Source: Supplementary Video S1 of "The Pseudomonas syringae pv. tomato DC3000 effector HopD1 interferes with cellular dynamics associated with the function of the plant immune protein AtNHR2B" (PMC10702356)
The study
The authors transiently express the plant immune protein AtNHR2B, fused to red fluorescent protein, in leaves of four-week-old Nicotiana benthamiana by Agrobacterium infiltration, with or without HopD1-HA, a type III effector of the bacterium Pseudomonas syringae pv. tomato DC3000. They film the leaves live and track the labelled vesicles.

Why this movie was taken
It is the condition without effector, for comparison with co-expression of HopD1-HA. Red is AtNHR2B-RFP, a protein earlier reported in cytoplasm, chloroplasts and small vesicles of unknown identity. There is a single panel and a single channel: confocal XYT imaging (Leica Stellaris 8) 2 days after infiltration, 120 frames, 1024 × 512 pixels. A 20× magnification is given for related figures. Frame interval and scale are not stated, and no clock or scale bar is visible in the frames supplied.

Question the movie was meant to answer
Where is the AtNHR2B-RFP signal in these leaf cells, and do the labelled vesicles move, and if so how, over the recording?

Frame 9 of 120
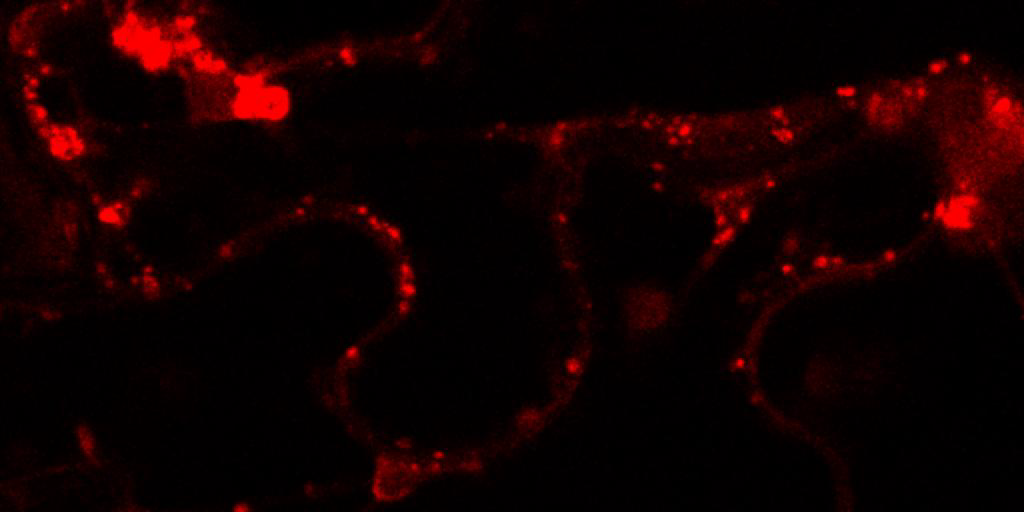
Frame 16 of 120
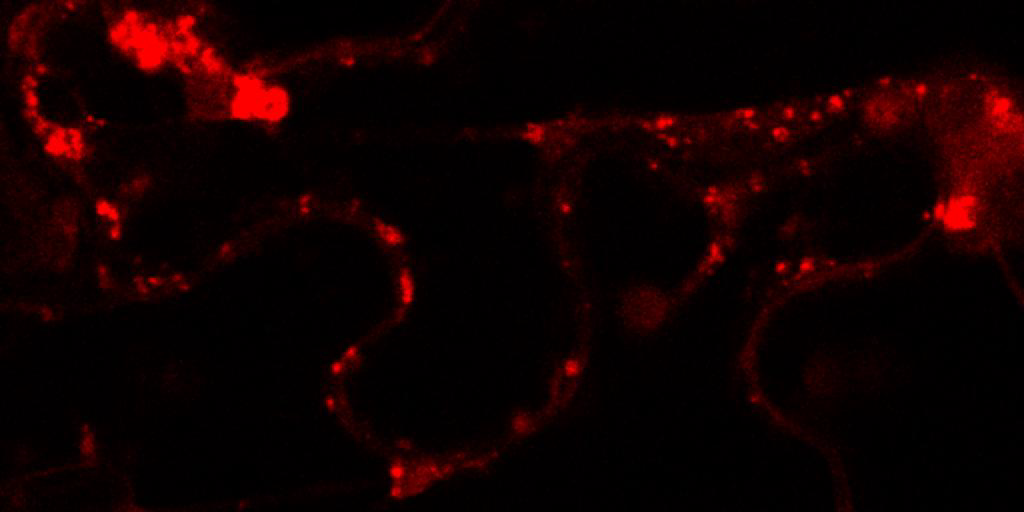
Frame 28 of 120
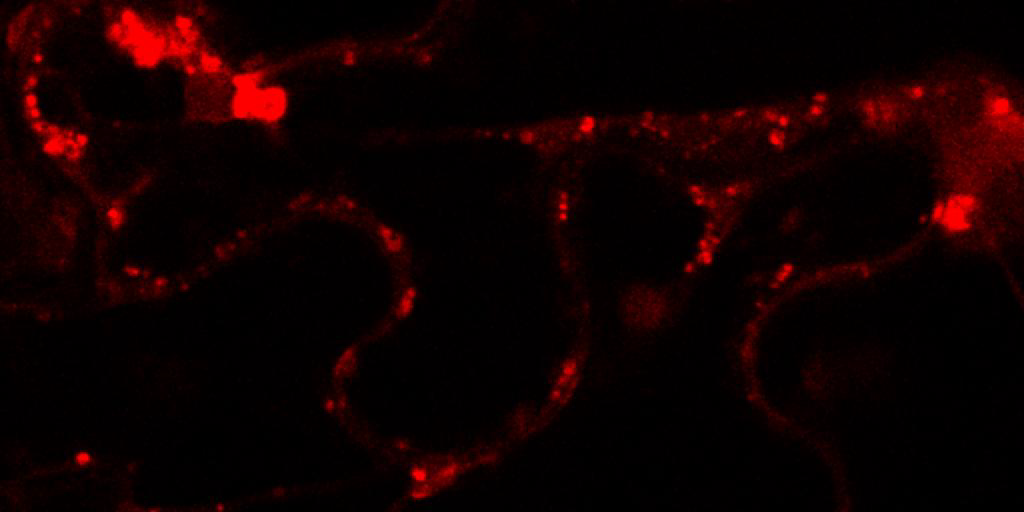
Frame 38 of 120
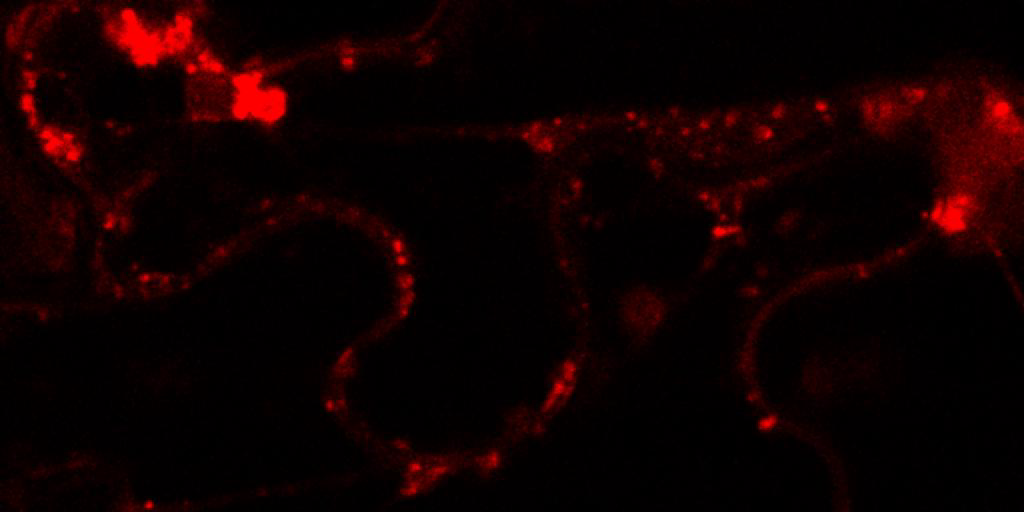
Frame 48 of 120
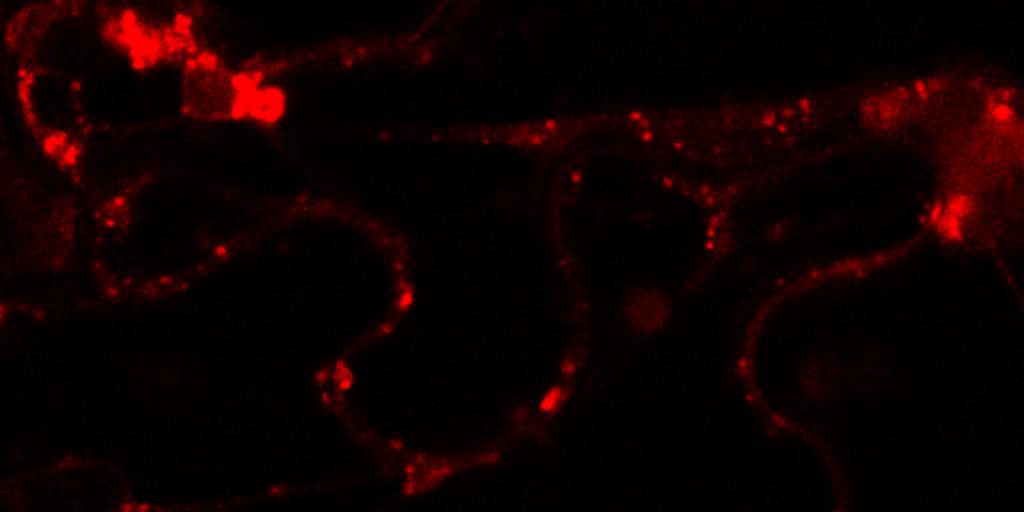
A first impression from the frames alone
A resident site in the sheet changes from a ring-like body to a group of puncta to a dimmer single body without leaving its place. Seen: a ring-like body larger than neighbouring puncta sits in the sheet from about 4 to 31. The same neighbourhood then holds a compact body (35-45), two or three close puncta (48-62) and a dimmer single body (75-86), while traffic passes along the margin. The notes describe the ring early on but do not follow the site. Inference: puncta may dock around one slow, unlabelled organelle such as a small plastid or enlarged endosome, so the ring is vesicles on its surface. Alternatively, a multivesicular structure opens and closes. The brief rosette beside the curved band near 31 could be the same arrangement.

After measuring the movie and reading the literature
One slow, lopsided body seems to turn
In one of the two movies, one slow body in a leaf cell's cytoplasm has a brighter patch on its edge that sweeps around it by roughly one turn over 38 frames, so the reported changes of shape are better explained by this movement, by passing vesicles and by fading than by one structure opening and closing.

What cannot be tested comes first. With one colour and one plane, nothing here identifies the organelle, shows that its bright spot is attached, or shows what moves it. The case is one body in one movie.

A slow body does sit in the cytoplasmic sheet. It is visible in all of frames 1-46, is about 15 px across against 8.7 px for ordinary puncta, and drifts while vesicles stream past. It is itself labelled. A disc with one bright spot fits best in 34 of 45 frames, a ring with a spot in 11 and a plain ring in none. Vesicles around an unlabelled core is therefore not the best picture, though a shallow central dip remains possible.

The spot travels around the disc: bottom, top, left, bottom, right by about frame 37, then partly back. Counting only small steps, it sweeps 318 or 423 degrees over 38 frames, depending on method. A planted fixed spot gives about zero and a planted turn is recovered. Among comparable 20-frame windows, only 2 of 57 in this movie sweep smoothly, both from this body, and 0 of 41 in the other movie; one smaller body there also does. The thresholds were chosen knowing this site.

Several measurements go against a steady turn. Net winding does not beat shuffled order (P=0.43), the directional test is modest (P=0.029, window chosen afterwards), one step is ambiguous, there are reversals, and there is no turning in frames 66-89. Leftward flow at the margin would turn the body the observed way, but in frames 24-46 that flow has no preferred direction, and late strong flow brings no turning. So flow is only a guess, and a vesicle crawling over a still body would look the same.

The puncta of frames 48-62 are other objects: a pair arrives from the right by frame 50, and another rests beside the body from about 54 to 62-64. The later dim body is probably the same one, but the crowded frames 47-53 leave that unproven. Its signal falls by about half or more, against 18% for the whole frame, so bleaching alone does not explain it.

The paper reports none of this. It pools tracks of vesicles and uses no organelle marker; every figure was opened, and the text read to the end. The nearest opened work, a review of plant organelle contacts (PMC7218140), covers resting and tethering in general. What remains new is small: one AtNHR2B-labelled body with a bright patch that moves around it.

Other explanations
1. A vesicle crawling on, or several docking in turn at, a body that does not turn (20%). FOR: visitors stop nearby at f48-64; some steps are large; no turning late. AGAINST: one spot, mostly smooth movement. A single crawling vesicle cannot be distinguished from turning here.
2. A cluster of a few puncta jostling below resolution (12%). FOR: spot offset 4-5 px is below the 8.7 px punctum width; f1-5 look two-lobed; sign-flip support for direction is weak. AGAINST: round, constant outline in f10-38.
3. A structure opening into puncta and closing (3%). AGAINST: puncta of f48-62 are followed arriving from outside, except for one large jump.
4. Chance stops, compression and focus only (5%). FOR: f47-53 identity and ring texture are weak. AGAINST: unbroken presence in f1-46; planted fixed spot does not give a sweep.

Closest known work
Nearest opened: PMC7218140 (passages read), review of organelle contacts in plants: reports physical tethers such as chloroplast-peroxisome and warns that proximity can be random collision. Same: small organelle resting at a larger one. Differs: no AtNHR2B and, in passages read, no turning.
PMC13680970 (opened, passages): N. benthamiana leaf cells, organelle contact and hydrodynamic flow as indirect causes of movement; linear motion, not turning.
PMC8967837 (opened, passages): AtNHR2B-GFP in cytoplasm and dynamic punctae; no resident body in passages read.
PMC7064621 (opened, passages): AtNHR2B in cytoplasm, chloroplasts and unknown compartments, with partners in several organelles.
PMC10702356 (opened): source, same movie, pooled vesicle tracks.
Search listing only: PMC7997971 (TGN zones), PMC8137707 (epidermal chloroplasts), PMC10124863 (fungal ring-like prevacuolar compartments).
Left as new: one AtNHR2B-labelled body with an off-centre bright patch that sweeps around it.

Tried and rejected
Net winding against shuffled order: uninformative (P=0.43). Fit-based screen for other turning bodies: non-specific, since many small bodies with fixed or undefined spots gave large net angles; replaced by the smooth-step test with planted controls. Body at (215,66): large fitted winding but irregular arcs, and no hit in the smooth-step test. Body near (570,370): crossed by a bright visitor around f20-22. Video 2 disc (467,179): no steady spot. Late phase f66-89: no turning. True ring around an unlabelled core: not supported. The rosette near f31 is visible but was not measured. Scale and frame interval are unknown, so no times are given.

